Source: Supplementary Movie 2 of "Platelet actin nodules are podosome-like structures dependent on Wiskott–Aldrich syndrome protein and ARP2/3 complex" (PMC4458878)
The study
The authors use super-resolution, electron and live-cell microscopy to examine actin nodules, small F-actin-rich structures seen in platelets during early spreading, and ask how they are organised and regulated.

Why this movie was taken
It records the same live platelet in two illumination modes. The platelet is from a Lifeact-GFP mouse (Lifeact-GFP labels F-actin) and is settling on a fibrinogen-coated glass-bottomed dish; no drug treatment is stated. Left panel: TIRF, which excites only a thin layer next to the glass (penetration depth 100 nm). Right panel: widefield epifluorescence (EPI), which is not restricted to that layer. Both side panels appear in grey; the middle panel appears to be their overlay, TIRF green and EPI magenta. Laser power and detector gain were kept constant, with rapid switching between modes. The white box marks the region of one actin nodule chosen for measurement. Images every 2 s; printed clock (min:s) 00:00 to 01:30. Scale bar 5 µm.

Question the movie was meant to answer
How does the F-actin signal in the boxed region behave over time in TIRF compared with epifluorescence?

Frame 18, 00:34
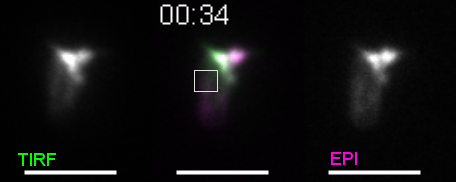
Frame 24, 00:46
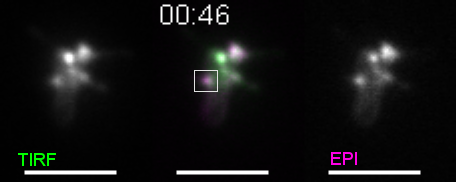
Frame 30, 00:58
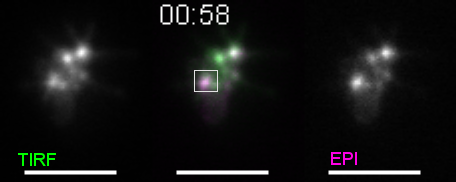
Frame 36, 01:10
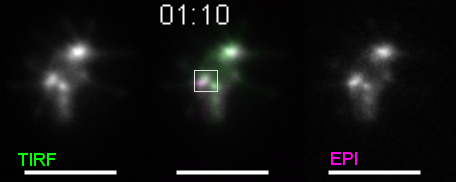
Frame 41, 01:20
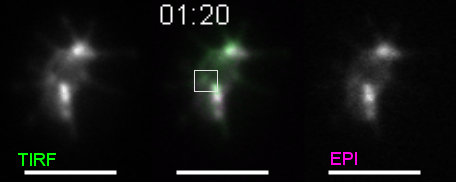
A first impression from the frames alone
A third abrupt step at 00:52 may be a hidden recording pause inside the nodule's lifetime. Seen and noted: between 00:50 and 00:52-00:54 several things change at once. The box brightens in both modes, a second focus appears beside it, the outer knob changes its TIRF/EPI balance, and several filopodia appear around the knob. The next intervals look gradual. Inference: the two suspected pauses come at frames 12 and 42 (00:22 and 01:22), and 00:52 is frame 27, exactly halfway, so steps would recur every 15 frames. If so, the earlier statement that the nodule's roughly 40 s lifetime escapes the pauses would be wrong and the true lifetime would be longer. A real cell-wide settling event, or a change of focus, could also link these changes, and the spacing could be chance.

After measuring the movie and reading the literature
Nodule's sudden step follows a recording rhythm
The sudden change at 00:52 is real in the pixels, but it fits a fixed rhythm of jumps that also runs through another platelet movie of the paper, so it most likely reflects an interrupted recording (a pause, a refocus or both) and not one fast movement of the actin nodule.

A platelet settling on fibrinogen builds an actin nodule inside the white box. The authors compare its brightness near the glass (TIRF) with widefield (EPI) and read a larger TIRF rise as downward movement. The first reader saw several changes at 00:52 and suspected a hidden pause.

Timestamps are not available, so a pause cannot be proven, and one test for it, alignment of the step with the cell's ongoing trend, gave no support.

The step itself is real. Frame 26-27 is the largest of 29 intervals between the other two steps, clearly in TIRF and narrowly in EPI. The box gains 35% in TIRF and 15% in EPI in one nominal 2 s interval. Filopodia and a second focus appear; background stays flat.

The main evidence is Movie 1. It jumps every 30 frames, at 11 of 11 predicted positions. The upper platelet shows all 11 and a second platelet all 6 after it lands. Movie 2 jumps at 3 of 3 positions every 15 frames. Two exposures per time point would make both periods 30 exposures (inference). Separate platelets stepping together point to the recording, not to biology.

There are limits. Movie 3 does not show the rhythm, and deleted frames would have been detected there in 10 of 10 trials, so this concerns Movies 1 and 2 only. The first boundary comes after 11 exposures in Movie 1 and 22 in Movie 2. Off-rhythm jumps also occur, mainly as platelets land.

The cause is untested. The new state persists, and brightening, shifting or blurring the earlier frame does not reproduce it, favouring missing time: about 2-3 s at frame 27. But apparent gaps disagree between boundaries, and in Movie 1 light rises and detail falls at 11 of 11. The focus correction named in Methods may act with a pause or instead of one.

The paper plots this step without comment in what I read. Fig. 6e shows TIRF leaping between 10 and 12 s, and Fig. 6f counts it as about 10 of 31 nm. My trace matches both peaks with T0 at 00:40. For this one nodule the suddenness should not be read as biology. The wider lifetime data are untested; lifetimes such as 19.5 s suggest they may rest on different timing.

So the observation is confirmed, the recording rhythm is well supported in two movies, and a pause is likely but unproven.

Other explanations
1. Focus correction alone, no missing time: about 25%. For: Methods state Olympus Z-drift correction; sharpness falls at 11 of 11 Movie 1 boundaries. Against: gain, shift and blur fits do not absorb the change; new filopodia and foci; at frame 27 the EPI signal falls at the knob while the box brightens (a check difference image); sharpness at Movie 2 boundaries changes inconsistently (TIRF +3.2, -6.7, -29.5%; EPI +24.4, -1.7, -12.4%). When ZDC fired is not stated.
2. Illumination or TIRF-angle reset alone: about 3%. For: consistent brightening. Against: EPI pattern changes too; background flat.
3. Real cell-wide settling, spacing by chance: about 5%. For: TIRF rises more than EPI; EPI margin at frame 27 is small. Against: largest of 29 intervals exactly halfway; Movie 1 rhythm in two platelets.
4. Codec keyframe or display rescaling: about 2%. Against: Fig. 6e, plotted as fluorescence intensity in the thousands, has the same step.

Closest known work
PMC4458878 (source, opened) is nearest: same nodule, same step plotted in Fig. 6e,f and counted as movement; left as new is only that the step sits on a periodic recording boundary shared with Movie 1. PMC5274539 (opened, passages): nodules in cortactin/HS1 knockouts; no test of live timing found. PMC7281675 (opened, passages): live platelet adhesion by DIC and IRM; no such rhythm in passages read. PMC10953376 and PMC13535882 (abstracts only, not opened): autofocus hardware, relevant to the refocus rival only. Five searches found nothing describing this rhythm.

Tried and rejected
Saturation. Repeated frames: none in Movie 1; Movie 3's left panel is blank after frame 121. Pure gain, shift and blur. Trend alignment as evidence for a pause: Movie 1 boundaries scatter around ordinary values; frame 27 gives 0.32 and -0.01 in TIRF, 0.15 and 0.05 in EPI, against about 0.2-0.3 normally: no support. One fixed pause length: inconsistent. Sharpness sawtooth within blocks: no steady drift. My earlier view that Movie 3 lacked power was wrong: injected gaps are found 10 of 10. My earlier claim of a shared phase in exposures is withdrawn (11 against 22).

